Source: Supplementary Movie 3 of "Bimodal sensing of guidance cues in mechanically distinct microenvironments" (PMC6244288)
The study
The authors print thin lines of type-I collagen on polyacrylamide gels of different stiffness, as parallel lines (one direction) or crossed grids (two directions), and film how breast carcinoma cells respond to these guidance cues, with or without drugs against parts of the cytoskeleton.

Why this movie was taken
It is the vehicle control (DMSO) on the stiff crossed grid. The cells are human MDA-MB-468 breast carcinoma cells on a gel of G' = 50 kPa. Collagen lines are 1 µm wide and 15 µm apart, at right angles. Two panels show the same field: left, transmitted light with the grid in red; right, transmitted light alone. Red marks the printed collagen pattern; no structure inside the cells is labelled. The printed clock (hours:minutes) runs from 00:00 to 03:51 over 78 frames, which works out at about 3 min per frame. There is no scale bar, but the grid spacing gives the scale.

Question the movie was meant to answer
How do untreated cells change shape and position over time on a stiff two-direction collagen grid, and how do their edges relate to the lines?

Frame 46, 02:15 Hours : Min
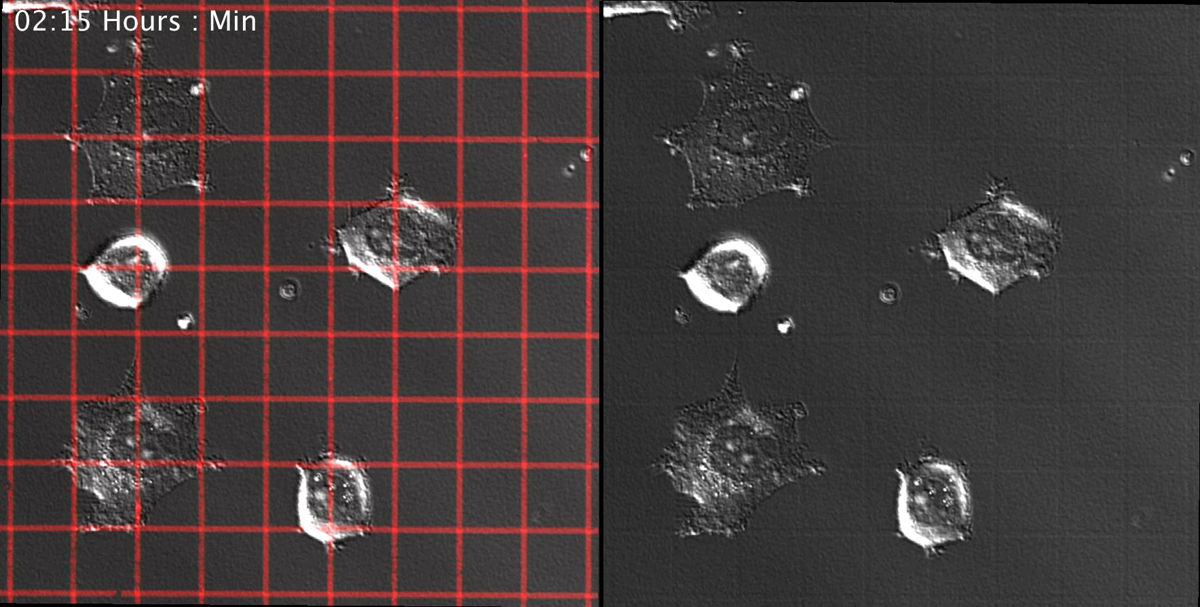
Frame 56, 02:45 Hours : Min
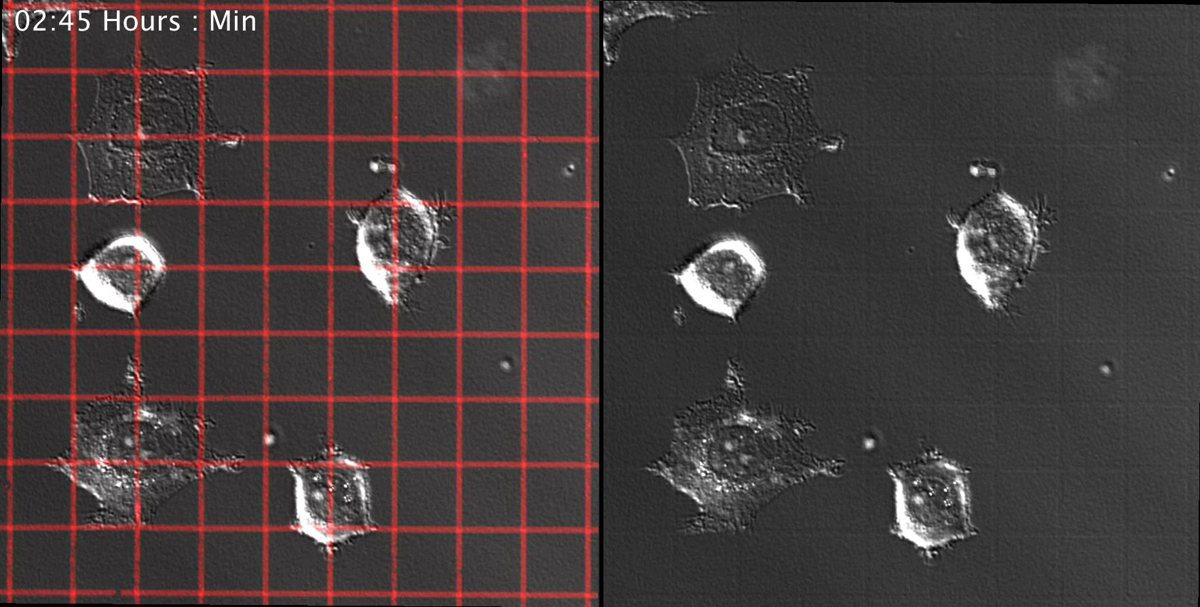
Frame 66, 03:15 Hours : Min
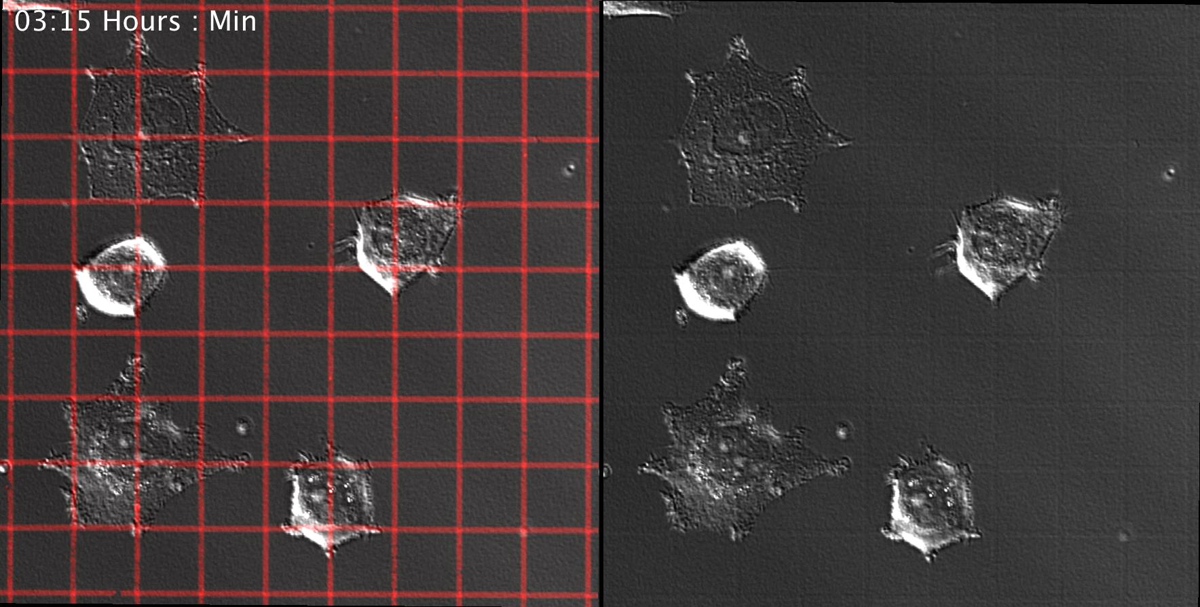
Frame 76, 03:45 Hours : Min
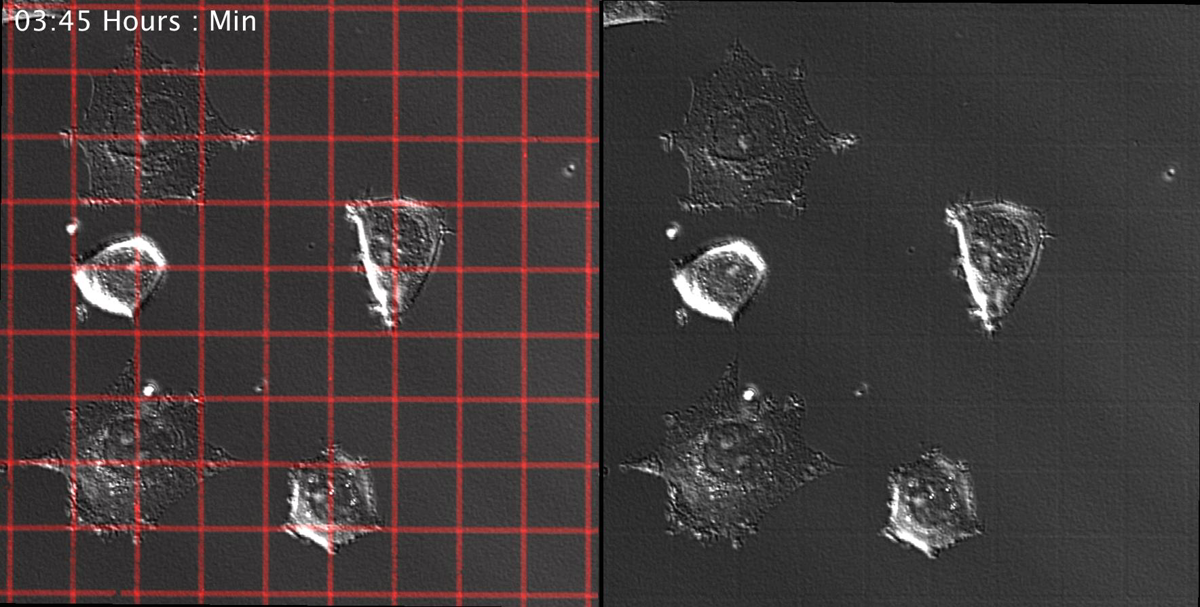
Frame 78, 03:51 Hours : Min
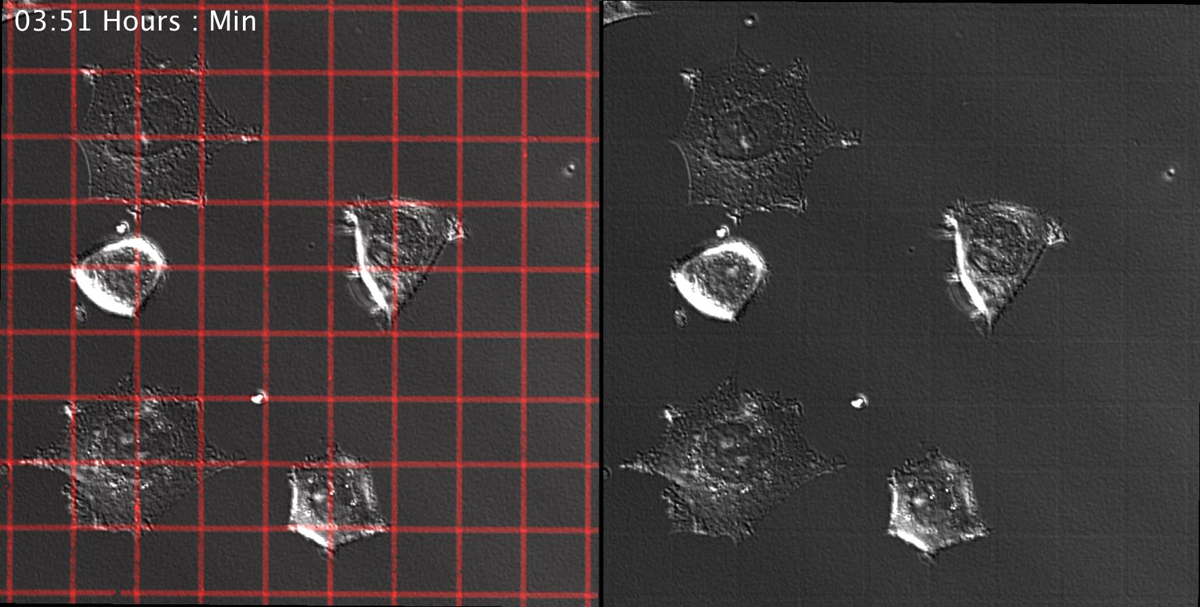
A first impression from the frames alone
A ragged tuft repeatedly precedes a sharp taut corner at the same place. Seen: a tuft at the top at 02:15-02:18 becomes a sharp top tip by 02:24. A rounded bulge at the upper left at 02:24 becomes a sharp corner by 02:30. A right-hand tuft at 03:03-03:09 becomes a corner with a nearly straight edge by 03:15. A lower tuft at 03:24 becomes an advanced, tapered lower end by 03:30-03:45. The lag is often about 6 min. Established: new adhesions can mature under tension after protrusion. Inference: the corner may form in a stereotyped cycle in which the tuft lands on collagen, adheres, collapses and is then loaded by the cortex. The regular lag could measure adhesion maturation. Not every tuft yields a lasting corner, as with the right side around 02:45-02:51.

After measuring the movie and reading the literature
Ragged tufts briefly push cell corners along collagen
In one cancer cell on a collagen grid, ragged tufts along the lines were often followed by a corner lying a few micrometres further out, but many corners already existed, some tufts failed, most gains were later lost, and no fixed delay was found.

The tests that the claim most needs came out against it or could not be run. There is no 6-min lag peak, corner sharpening after tufts is not significant (p = 0.075 against the same places at random times; p = 0.16 after against before), and adhesion and tension are untestable because nothing inside the cells is labelled.

What is seen is in one cell. All four named tuft episodes are real: top at frames 46-48, upper left at 48-49, right at 60-67 and bottom at 68-70. But the bottom corner was sharp before its tuft, and the upper-left corner faded within about 12 min. Other tufts failed: the right side at 42-43, and a lower-right tuft at 66-68 that left only a dot. Under a strict rule, tuft gone and corner sharp, 5 of 11 tuft peaks gave a corner, 12-27 min after the peak. By eye, three of the four picked episodes look like 6 min, which is just two frames.

The clearest remaining pattern is in edge position. On the three line tracks, the tip lay about 2-5 um further out shortly after 6 of 7 testable tufts, though one overlapped the next tuft and at least three of the six gains were later lost. The forward-backward asymmetry supports this in frames 42-78, but in frames 20-41 of the same cell it is absent at 3-6 min. So this is a temporary gain in one cell over part of the movie, not a rule. Tufts also prefer collagen: 70% of their pixels are within 2 um of a line against 46% of the surrounding ring, in 36 of 37 frames. Shared preference for the lines alone could explain much of the sequence.

In 2 of 3 other movies, by eye, ruffling tufts sit on tapered tips for many frames rather than coming first. Under blebbistatin, branched line-following protrusions replace the polygon. No lag was measured there.

The source paper already describes oscillatory advance-retraction and plots it for these stiff grids in Supplementary Fig 7, naming a transient adhesion mode beside steady adhesion-based protrusion. Figs 1, 3 and 5-8 were not opened as images. The nearest outside paper opened, PMC4167701, shows adhesions maturing through local protrusion-retraction cycles in fibroblasts. Only the per-tuft tally in one cell is left as new. The best reading is known line-guided probing with partial, often temporary retention.

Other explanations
1) Stereotyped tuft-to-corner cycle with an about 6 min adhesion-maturation clock. For: 3 of 4 picked episodes look like about 6 min from peak by eye. Against: no lag peak, only 5 of 11 peaks pass the strict rule with lags 12-27 min, sharpness after tufts not significant (p = 0.075 and 0.16), clear failures. About 5%.
2) Co-location only: collagen lines host both tufts and corners, so one follows the other by chance. For: strong line enrichment, lag-0 peak, weak sharpness asymmetry, no edge asymmetry at 3-6 min in frames 20-41. Against: edge position after tufts in 6 of 7 and the top corner arising from a blunt apex. As the whole explanation about 14%.
3) Blebs or floating debris mistaken for tufts. For: one debris peak (frame 56, removed); the rounded bulge at frame 49 could be a bleb or folded ruffle. Against: attached, spiky, multi-frame texture elsewhere. About 1%.

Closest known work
PMC6244288 (source; opened): same cells; apical protrusion-retraction cycles along lines plotted. Differs: does not follow each tuft to a corner in the parts read.
PMC4167701 (nearest outside paper; opened, passages): in fibroblasts, filopodial adhesions mature only where the nearby lamellipodium cycles and then pauses; matured adhesions last over 10 min and couple to edge stress fibres. Same protrude-retract-stabilise logic; differs in cell type, flat fibronectin, labelled integrin and cycles of about 1 min.
PMC6481732 (opened, passages): cells on printed fibronectin lines; ruffling seldom at straight actin-rich edges, and protrusion stability depends on line alignment. Differs in cell type; no tuft-to-corner lag in the passages read.
PMC8942371 (not opened; abstract opening only): protrusion-retraction cycles timed with Rac1 and RhoA.
Left as new: only the per-tuft tally in one cell.

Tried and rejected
A +6 min lag peak: absent. Sharpening beyond same-angle chance: not significant. A lasting ratchet: not supported, since at least 3 of 6 gains were lost and the 3-6 min edge asymmetry is absent in frames 20-41. Grid drift: none. The 4-px vertical panel offset was corrected for the line-distance result. Debris peak at frame 56 removed. Frames 19 and 32 failed segmentation and were excluded. The lower-middle cell keeps small tufts on standing corners for about 90 min, against a simple order. Not run: lag or success in other cells and movies, tuft fate off the lines, effect of stiffness or blebbistatin. Not possible here: labelled adhesion, actin or myosin, and 5-10 s sampling.

